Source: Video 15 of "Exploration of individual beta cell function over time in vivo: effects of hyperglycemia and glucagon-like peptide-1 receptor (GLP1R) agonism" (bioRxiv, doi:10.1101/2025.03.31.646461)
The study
The authors graft mouse pancreatic islets into the anterior chamber of the eye of host mice and film calcium in individual beta cells through the eye under isoflurane anaesthesia, over days, in healthy and metabolically stressed hosts.

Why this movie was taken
It tests an acute drug injection in a wild-type host on a high-fat-high-sucrose (HFHS) diet, on day 8 of the imaging series, about 21 weeks after grafting. Donor islets (Ins1Cre:GCaMP6f) carry the calcium sensor GCaMP6f in beta cells only (green, brighter when calcium rises). Magenta is presumably PA-mCherry, delivered by adenovirus and fluorescent in scattered cells, used as landmarks to find the same plane again. Left panel: after intraperitoneal vehicle (PBS). Right panel: after intraperitoneal Exendin-4, a GLP1R agonist (1 nmol/kg). The recordings were made one after the other and are shown side by side. Single confocal plane, acquired at 3 Hz; blurred frames may have been removed and focus was adjusted by hand. Dark areas inside islets include blood vessels. Printed clock 0 to 699.30 s; scale bar 25 µm.

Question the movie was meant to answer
Does beta-cell calcium activity across the islet, in space and time, differ between vehicle and Exendin-4, and if so how?

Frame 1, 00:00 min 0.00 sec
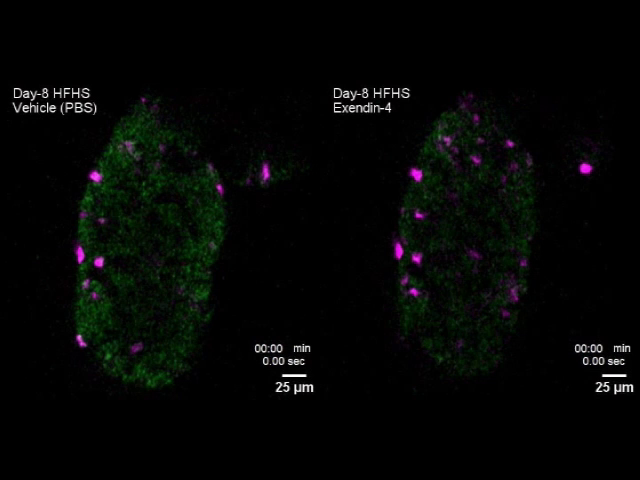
The graft is a mouse islet living in the eye's anterior chamber, where grafts are normally re-vascularised from the iris, so its beta cells sample the host's blood glucose and anything injected into the host. In a beta cell, glucose metabolism raises ATP, which closes KATP channels. The membrane depolarises, voltage-gated calcium channels open, and the calcium that enters triggers insulin release. Connexin-36 gap junctions pass this depolarisation between neighbours, so calcium often rises as islet-wide waves or pulses. Exendin-4 acts on the Gs-coupled GLP1R, and the resulting cAMP, through PKA and Epac2, strengthens excitability and secretion when glucose is permissive. The test here is whether that changes how often, how strongly and how coherently beta cells fire in a host stressed by the HFHS diet.

At time zero, beta cells in both recordings look to be near resting calcium: GCaMP6f is dim and grainy across the islet, with no cluster of cells or wavefront standing out. One frame cannot separate quiet cells from a pause between pulses. The vehicle islet starts roughly twice as bright, at the rim and in the core alike, while the landmark cells are about equally bright in both. A small difference in plane is therefore unlikely to be the whole reason. Higher resting calcium, sensor bleaching before the second recording or a different detector setting could each explain it, so the two panels are better compared by change than by brightness.

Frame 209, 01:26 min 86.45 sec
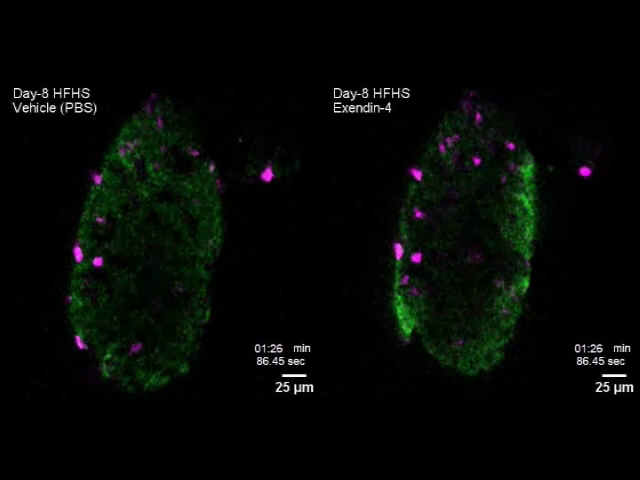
Beta cells in the Exendin-4 islet have begun to fire in regional groups, while those under vehicle stay near baseline. Exendin-4 cells were still dim at about 58 s, apart from a faint rise near the upper tip. By 73 s GCaMP6f was bright at that tip and along the upper part of the opposite rim. By 86 s the tip had faded, the rim activity had widened inward, and calcium had risen at the lower flank and, more weakly, toward the lower pole. The focal plane shifted earlier, but the landmark cells were back in place before the rise, so this is probably calcium.

Neighbouring cells rising together suggests gap-junction spread. The separate patches could be several initiation sites, or one wave travelling partly outside this plane. The core stays dim, perhaps less excitable or simply less well imaged. GLP1R-driven cAMP may be lowering the firing threshold, though one onset cannot show that the drug caused it.

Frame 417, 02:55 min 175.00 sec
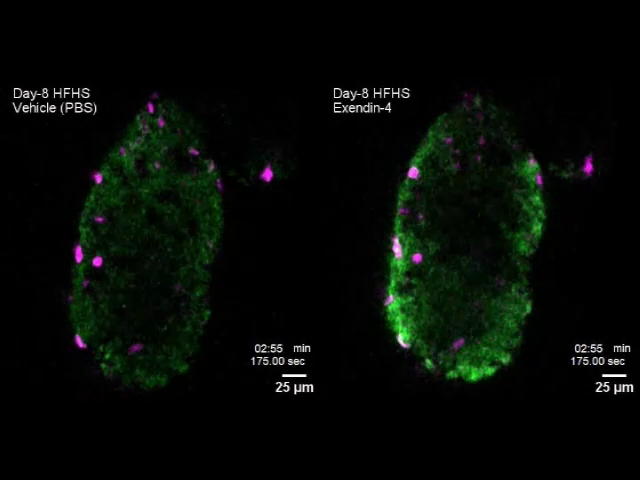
Exendin-4 beta cells recruit region by region into long calcium elevations, while the vehicle islet shows only dim, diffuse GCaMP6f with small fluctuations. The upper rim opposite the lower flank stays bright from about 86 to 160 s, outlasting a brief pulse. The lower pole is dim at 102 s, rises along one side by 116 s, and is active nearly across its width by 146 s, when the tip has also brightened again. Landmarks match fairly well between 102 and 116 s, so that rise is probably calcium.

Such slow recruitment, with the rim already active, argues against the single fast wave I considered earlier. More likely, regions cross threshold separately, with spread through gap junctions within each. The dark gap between rim and pole may be a vessel or a weakly coupled border. Sustained entry would fit cAMP-enhanced excitability. By 175 s the tip and rim have dimmed while the lower flank is bright, but the landmarks show a plane shift, so deactivation is uncertain.

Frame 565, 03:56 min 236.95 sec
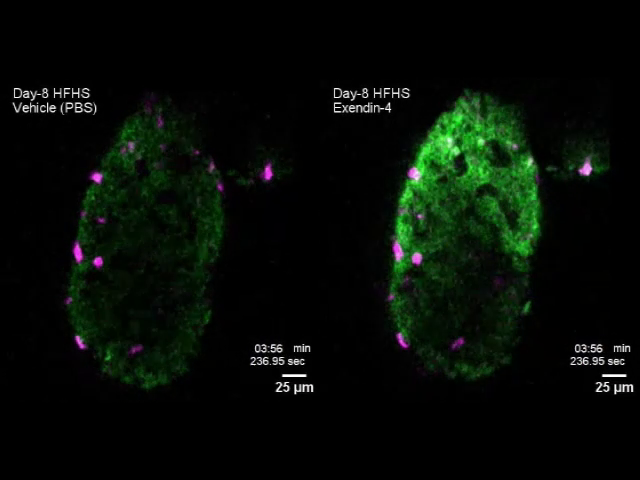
Under Exendin-4, calcium activity spreads across most of the beta cells in this plane, then the islet splits into an active upper half and a quiet lower half. At 195 s, the upper rim, the flank below the tip and the lower half are active around a dim upper core. By 216 s, that core has filled in too, outlining dark, probably vascular, gaps. The lower half drops abruptly at about 230 s, its inner cells and pole to near baseline and its paired-landmark rim only partly, while the upper half stays bright. Landmarks match across the drop, so this is probably calcium falling rather than a focus change.

The upper core can therefore fire, which weakens my suggestion that it was less excitable. The active zone now ends near the dark gap noted earlier, supporting a weakly coupled border between regions, each repolarising on its own schedule. cAMP probably prolongs these elevations without synchronising the whole islet.

Vehicle beta cells have also begun to fire, but only locally. The shoulder beside the tip, on the side of the paired landmarks, pulses at about 183, 193, 213 and 232 s with landmarks steady. Each pulse lasts about 4 to 6 s at half height. The one at 193 s reaches cells about 60 µm farther down the rim within about 2 s, which suggests gap-junction spread along the edge, while the core does not respond.

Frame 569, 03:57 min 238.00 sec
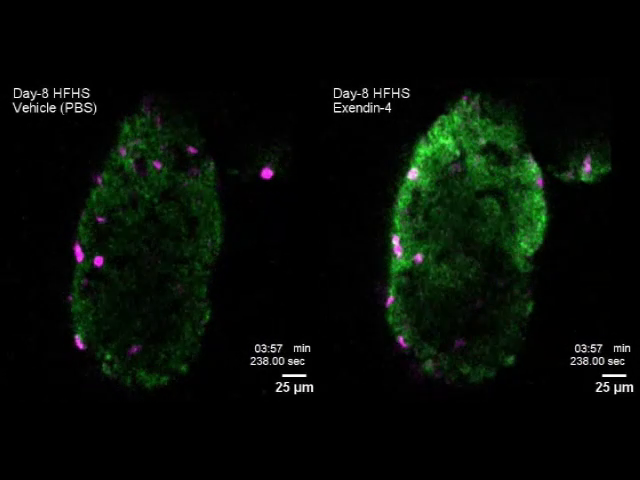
The beta cells probably did not change state in this one second. Under Exendin-4, the upper half is still in its long calcium elevation and the lower half is still largely quiet. GCaMP6f has dimmed sharply in the upper core while both flanks stay bright, but the landmarks changed at the same moment: the bright cells beside the upper vascular gap vanished, one appeared on the flank, and the gaps changed outline. The plane has therefore moved, and the core loss cannot be read as repolarisation, although calcium could fall this fast.

The active flank still ends near the same border at this slightly different depth, so the division between regions probably extends through some thickness of the islet. Because a small shift alone can darken the core, the core "filling in" by 216 s may also have been partly a plane effect, which makes my inference about its excitability less secure. Vehicle cells are dim, but this second falls after the shoulder pulse at 232 s has ended, so their silence here is only a gap between local pulses.

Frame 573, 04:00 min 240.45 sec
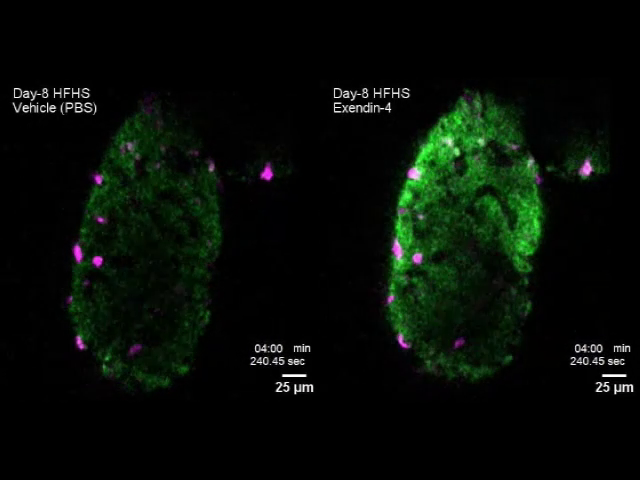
The upper-half beta cells under Exendin-4 are probably still in the same long calcium elevation, and the upper core never switched off. GCaMP6f in that core recovers over about 2.5 s, stepwise with the landmarks: the bright cells beside the upper vascular gap return, while the cell on the opposite flank fades. The plane is therefore moving back, so this is mostly a return to view rather than a new wave, though a small calcium rise cannot be excluded.

This restores some confidence that upper-core cells can fire, which I had doubted at 238 s. Active cells now line both sides of the hooked, probably vascular, gap, so a vessel alone need not separate activity; cells may stay coupled around its end or above and below it. The lower half remains much quieter, so the regional division persists. Vehicle cells show no new pulse in these 2.5 s.

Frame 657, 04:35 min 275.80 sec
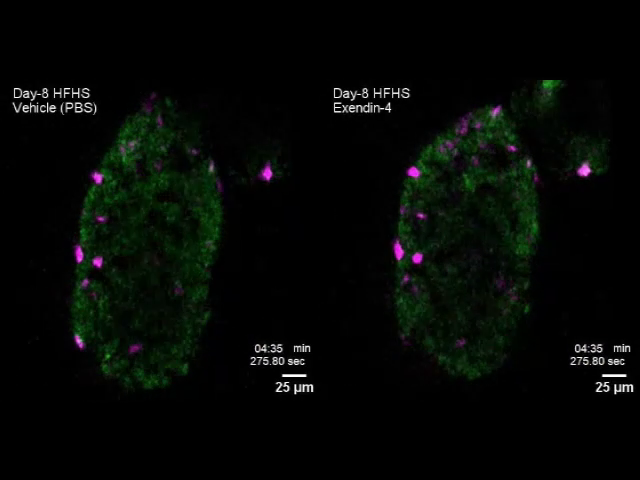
The Exendin-4 beta cells come down from their long calcium elevation, and the regions again do so on different schedules. The lower half re-fires for about 10 s, brightening nearly across its width from about 241 to 252 s and ending by 256 s. Most landmarks stay matched through it, so this is probably a real second, shorter burst in cells that had just repolarised. The upper half switches off in turn: the flank opposite the paired landmarks fades from about 256 to 265 s, the paired-landmark flank and upper core by about 268 to 270 s, and the tip last, by 275 s. The upper half is therefore not one synchronous unit.

By 276 s the whole visible islet is near baseline. The islet moved briefly near 270 s, but the landmarks are matched before and after, making real repolarisation likely. Voltage-gated channels have probably closed as KATP or other potassium currents recovered. Exendin-4 therefore seems to permit long episodes, not continuous firing.

Vehicle cells keep pulsing locally at the shoulder beside the tip, at about 248 and 265 s. The second pulse continues down the paired-landmark rim, and the opposite upper rim brightens about 3 s after the shoulder peaks. The core takes no part.

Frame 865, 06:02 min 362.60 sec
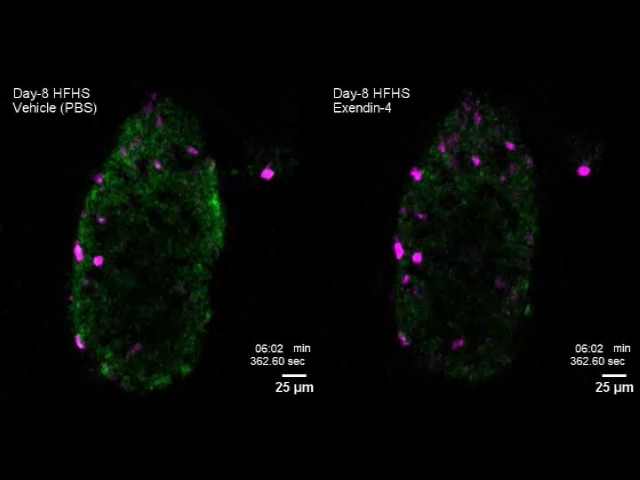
Exendin-4 beta cells fire once more and then mostly fall quiet, except for one flank. The tip and the paired-landmark flank rise first, by 285 s; the rest of the upper islet, core included, follows by 288 s, and the lower half joins more weakly at about 288 to 293 s. The lower half also leaves first: at 294 s the upper half is still bright above it, and by 300 s the islet is near baseline. The quiet at 276 s was therefore only a pause, and gap junctions can evidently recruit most of the islet within about 8 s, perhaps because cells were near threshold. That the same border reappears as activity ends supports a weakly coupled division. The empty bands at 289 and 334 s are motion.

The quiet is not uniform. On the lower flank opposite the paired landmarks, cells fire weakly at about 313 s and then as a broad patch from about 332 to 344 s. That flank can evidently reach threshold alone while recovered potassium currents keep the rest silent.

Vehicle cells keep pulsing at the shoulder and paired-landmark rim, at about 286, 305, 322, 338 and 355 s, roughly every 17 to 22 s. The opposite upper rim fires at 286, 306, 328 and 361 s, sometimes within seconds of the first. Neither spreads visibly inward, suggesting local oscillators.

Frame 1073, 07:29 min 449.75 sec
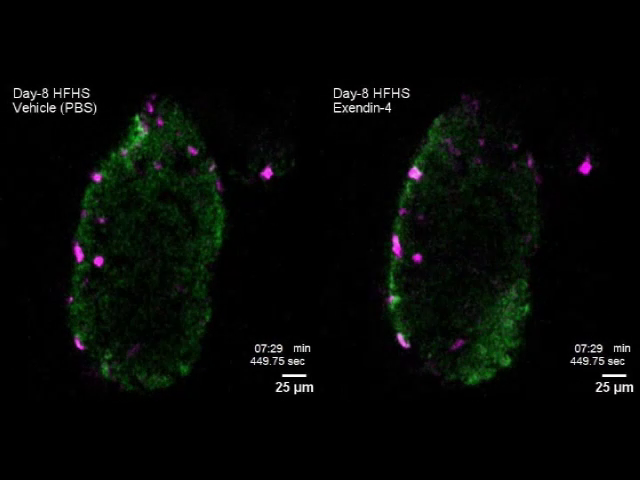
Exendin-4 beta cells come out of their quiet phase from one flank. The lower flank opposite the paired landmarks fires from about 379 to 387 s, again as a small cluster near 392 s, and then for longer, about 400 to 416 s, when activity reaches toward the pole and a strip beside the tip is raised too. The bright arc at 407 s is shaped by motion, but the same flank is active in undistorted views before and after it, so the firing is real. All this has faded by 421 s without recruiting the islet. From about 438 s the flank fires again, and by 450 s that flank and the adjoining pole are broadly active, as is a thin strip along the paired-landmark rim, while the core and most of the upper islet stay dim. The flank probably holds more excitable cells that reach threshold first as potassium currents wane, with each burst recruiting more neighbours.

Vehicle cells show repeated local firing: the upper rim opposite the paired landmarks pulses at about 373, 395, 421 and 443 s, with weaker pulses between, and the shoulder beside the tip at about 395, 408, 428 and 451 s. Intervals are mostly 12 to 23 s. A local oscillator therefore seems to work without drug; Exendin-4 may mainly enlarge the recruited territory and lengthen each episode.

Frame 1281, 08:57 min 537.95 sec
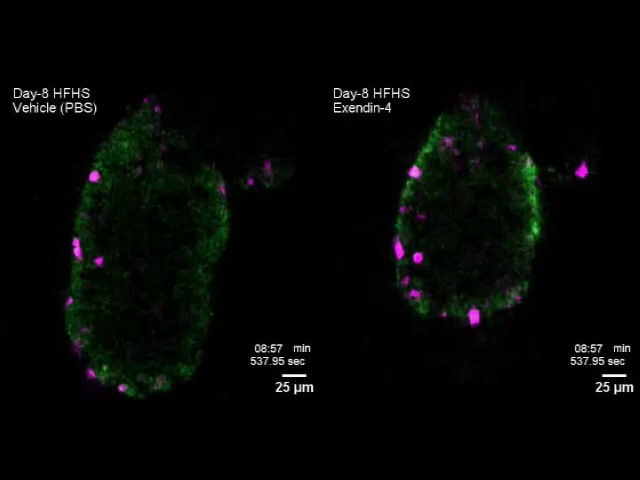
Exendin-4 beta cells keep cycling in regions rather than firing as one unit. The lower flank and pole stay active from 450 to about 500 s. A thin strip of the paired-landmark rim is raised from about 460 to 485 s, and the upper flank opposite it, dim at 450 s, becomes bright by about 490 s. Activity may have spread up that side from the lower flank through gap junctions, although a plane shift at 478 s blurs the route.

By 509 s the lower half has quieted, then it fires again across nearly its full width from about 519 to 534 s. Landmarks match well across this dip, so it is probably real calcium cycling. The upper opposite flank stays raised through most of it, so the two regions probably repolarise independently. At 538 s the pole has left the plane, as the new landmark there shows, so its activity is unknown.

Under vehicle, both rims keep pulsing without spreading inward: the shoulder beside the tip at about 509 and 533 s, and the opposite upper rim at about 474, 503 and 528 s. The pulses are sparser than before but still brief, supporting local oscillators whose recruited territory is smaller than under Exendin-4.

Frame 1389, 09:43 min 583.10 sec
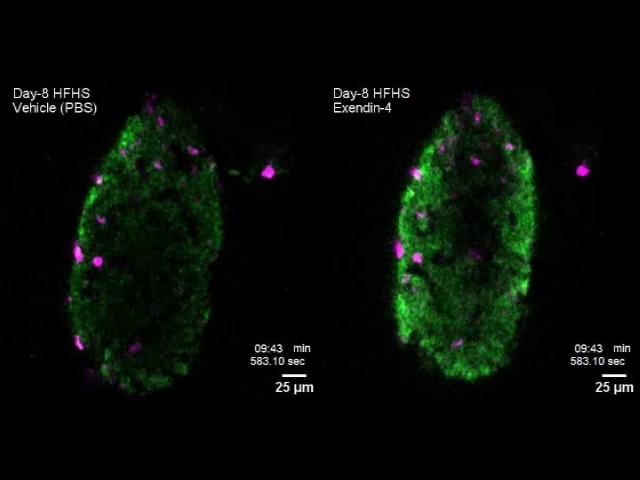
Exendin-4 beta cells recruit most of the visible islet again, region by region, over about 30 s. By 545 s GCaMP6f is low across the lower half, so the burst seen at 523 s has ended. Undistorted views then show the rise starting at the lower pole by about 551 s, filling the lower half by 553 to 558 s, and taking in the paired-landmark rim by about 558 to 565 s. The opposite upper flank, already raised, broadens inward by 583 s. Landmarks match well between 545 and 583 s, so the overall rise is probably calcium. The order suggests gap-junction spread up from the pole along the paired-landmark side, with cAMP supporting excitability. The upper core stays dim, so recruitment is incomplete.

Under vehicle, much of the diffuse brightness tracks alternating landmark sets and is probably focus, but two rounds of local firing stand out in matched planes. The opposite upper rim pulses at about 549 to 551 s and the shoulder and paired-landmark rim at about 552 s; the shoulder and that rim fire again from about 579 s and are still active at 583 s. Neither round spreads inward.

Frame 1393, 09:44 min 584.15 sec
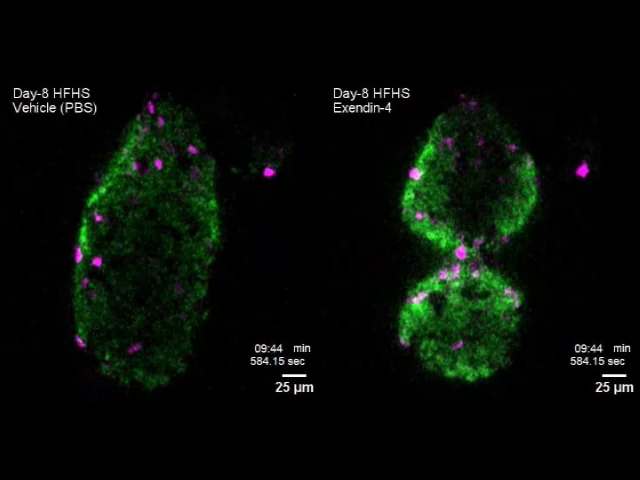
The Exendin-4 islet has not pinched in two: its beta cells are probably still in the same broad calcium elevation. Living islet tissue could not constrict to a narrow waist in about one second. The islet most likely moved through the focal plane partway through the line-by-line scan, perhaps with a breath, so the middle was sampled where its cross-section is small. New landmarks crowd the waist, while the cell at the lower pole and the upper-rim cell stay in place.

GCaMP6f is bright along both sides of the waist, so the elevation probably reaches outer beta cells at another depth as well as those in the usual plane. Tissue just below the waist is also brighter inside than before, suggesting that part of the core's dimness is optical, with less signal recovered from deeper cells. The waist is not a border between regions.

Vehicle landmarks shift too. The upper rim strip stays bright without inward spread, consistent with local firing.

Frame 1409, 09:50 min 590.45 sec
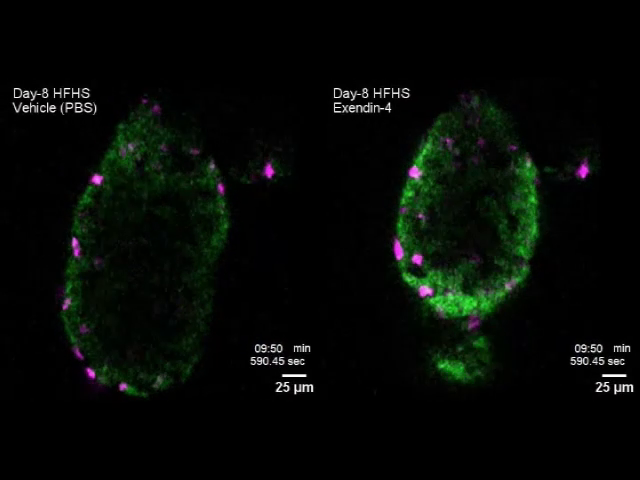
The beta cells under Exendin-4 hold their broad calcium elevation along both flanks and across the lower half, while the upper core still lags. The islet is whole again by 586 s, confirming that the first waist was motion. Between about 587 and 589 s GCaMP6f brightens modestly and almost everywhere at once, in both flanks and the lower half alike. Such a uniform step in cells already active is as easily a small change of focus as new calcium entry, so I see no clear recruitment of new neighbours. The long plateau itself implies that depolarisation and calcium entry are being sustained, probably helped by cAMP.

At 590 s a second apparent waist forms nearer the pole, again too fast for tissue. Its bright edge and the separate bright pole suggest cells there are still active.

Under vehicle, the brightness at the tip near 586 s comes with changed landmarks and is not clear firing. Once the plane returns at about 587 s, the shoulder and paired-landmark rim are still raised, so their local burst continued through the shift. It has faded by 588 to 589 s, having lasted about 8 to 9 s without reaching the core.

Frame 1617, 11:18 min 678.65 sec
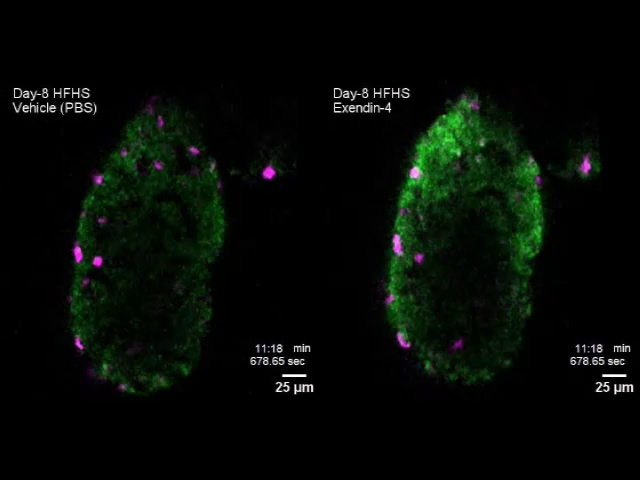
Under Exendin-4, beta cells shift from staggered regional episodes to pulses that take in most of the islet. GCaMP6f has dropped almost everywhere by about 595 s. A first pulse begins along both rims at about 605 s, reaches the lower half by 609 s, and spans tip to pole by 615 to 620 s; the lower half falls first and the paired-landmark rim last, by about 625 s. A second begins in the lower half and the opposite flank at about 640 s, spreads to the tip and the paired-landmark flank by 648 s, and ends by about 665 s. Each lasts about 20 to 25 s, and their onsets are about 35 s apart. Landmarks hold through most of these swings, so this is probably calcium. The lower core rises too, so its usual dimness is not purely optical; the upper core joins only weakly and late. The two pulses start in different places, so no fixed pacemaker is evident. Gap junctions probably carry depolarisation across the regional borders when most cells are near threshold, and potassium currents then end each pulse. By 679 s the tip and both upper flanks are active while most of the lower half is dim, so regional firing has probably returned.

Under vehicle, the shoulder fires at about 612 s, followed within about 4 s by the paired-landmark rim and then the opposite rim. The opposite rim fires again at about 650 and 670 s. None spreads inward; the later two come with shifting landmarks.

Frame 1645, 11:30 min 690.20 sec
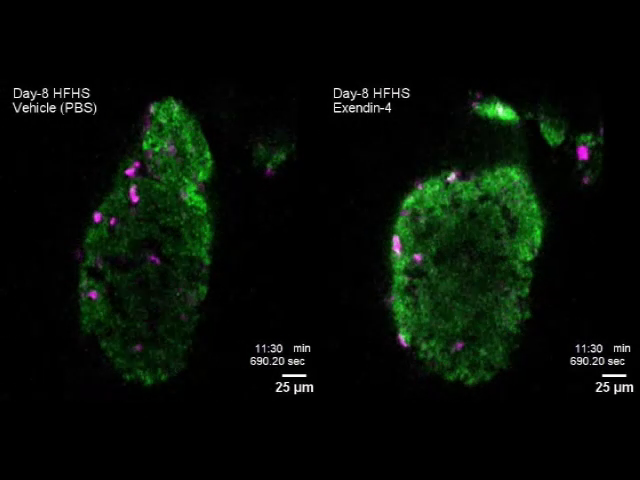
Under Exendin-4, the beta cells go from regional firing to near-islet-wide activity within about 5 s. At 679 s GCaMP6f is high in the tip and upper flanks. By 680 s it has begun to rise along the flank carrying the paired landmarks, and by 684 s the lower half is active across most of its width, core included. The paired and lower-pole landmarks hold, and the lower half is still brighter at 688 s in a plane closely matching 679 s, so this is probably calcium. Active upper cells may be recruiting the lower half through gap junctions, though independent firing there is possible. This supports the idea that regional borders are intermittently crossed, not fixed.

The lost upper islet at 684 and 690 s and the split at 687 s are motion, since the islet is whole at 688 s.

Under vehicle, the shoulder and paired-landmark rim brighten at about 682 to 685 s, and the opposite upper rim at about 688 to 689 s. Both strips look like the local pulses seen before, though the plane is drifting, so their sizes are uncertain. At 690 s the tip and adjoining flank brighten as the landmarks are rearranged, so a change of plane could explain that. No islet-wide recruitment can be established.

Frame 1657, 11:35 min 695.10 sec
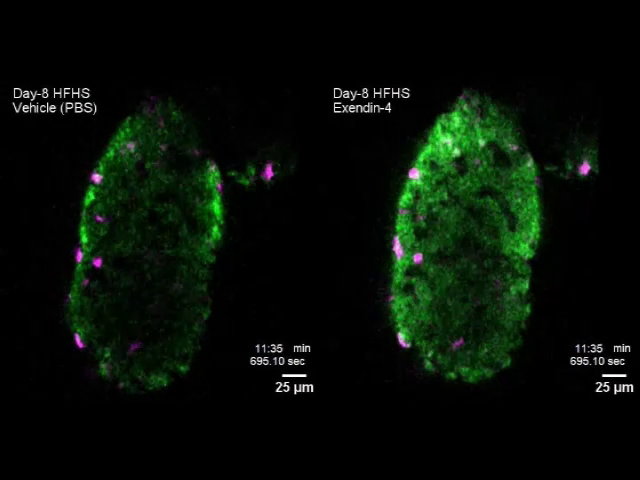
Exendin-4 beta cells hold their near-islet-wide calcium elevation. The upper islet, absent at 690 s, is back and bright from tip to flanks by 691 s, and the lower half stays moderately active, so the activity that reached it by 684 s has lasted at least 10 s. Calcium entry is therefore sustained, probably by continued depolarisation. The split at 693 s is motion, and the core's dip at 694 s and recovery by 695 s come with shifting gaps, so I would not call that a new wave.

Under vehicle, two opposite rim strips are bright at 694 and 695 s, and the paired-landmark side was already bright at 693 s. The core stays dim, so these are probably separate local bursts. The tip loses its brightness as the landmarks rearrange, supporting a plane effect at 690 s.

Landmarks now match well between recordings, making this the fairest comparison yet: vehicle activity is confined to rim strips, whereas Exendin-4 activity spans most of the islet. One islet recorded sequentially cannot prove the drug caused this.

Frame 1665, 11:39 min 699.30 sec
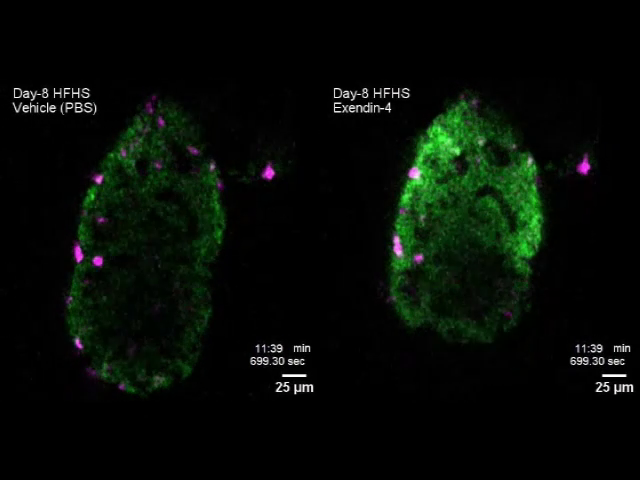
Under Exendin-4, the lower-half beta cells probably leave the shared calcium elevation while the upper half stays in it, so the movie ends with regional activity again. GCaMP6f in the lower core falls between 695 and 697.5 s, while the paired and lower-pole landmarks hold and the upper flanks stay bright. That favours calcium decline, probably repolarisation, though small focus changes may contribute. By 699 s the pole has left the plane and a new landmark has appeared, so the shortened islet and further dimming are not evidence of calcium change.

Under vehicle, the rim opposite the paired landmarks dims by 696.5 s, while activity on the paired side appears farther down that rim, then fades by 699 s. Shifting pole and tip landmarks leave the timing uncertain, but neither strip recruits the core.

Overall, vehicle activity is a recurring train of brief pulses, a few seconds each, along two stretches of rim, whereas Exendin-4 activity is stronger, longer and wider, with only intermittent islet-wide coherence. That fits cAMP-enhanced excitability acting through gap-junction coupling, but neither mechanism was measured here, and sequential recording leaves drift in glucose or anaesthesia possible. In mouse pancreas slices, Exendin-4 raised active time mainly through more frequent oscillations and lengthened each by only about 10% [PMC10826511], so the long elevations here are not simply that effect.

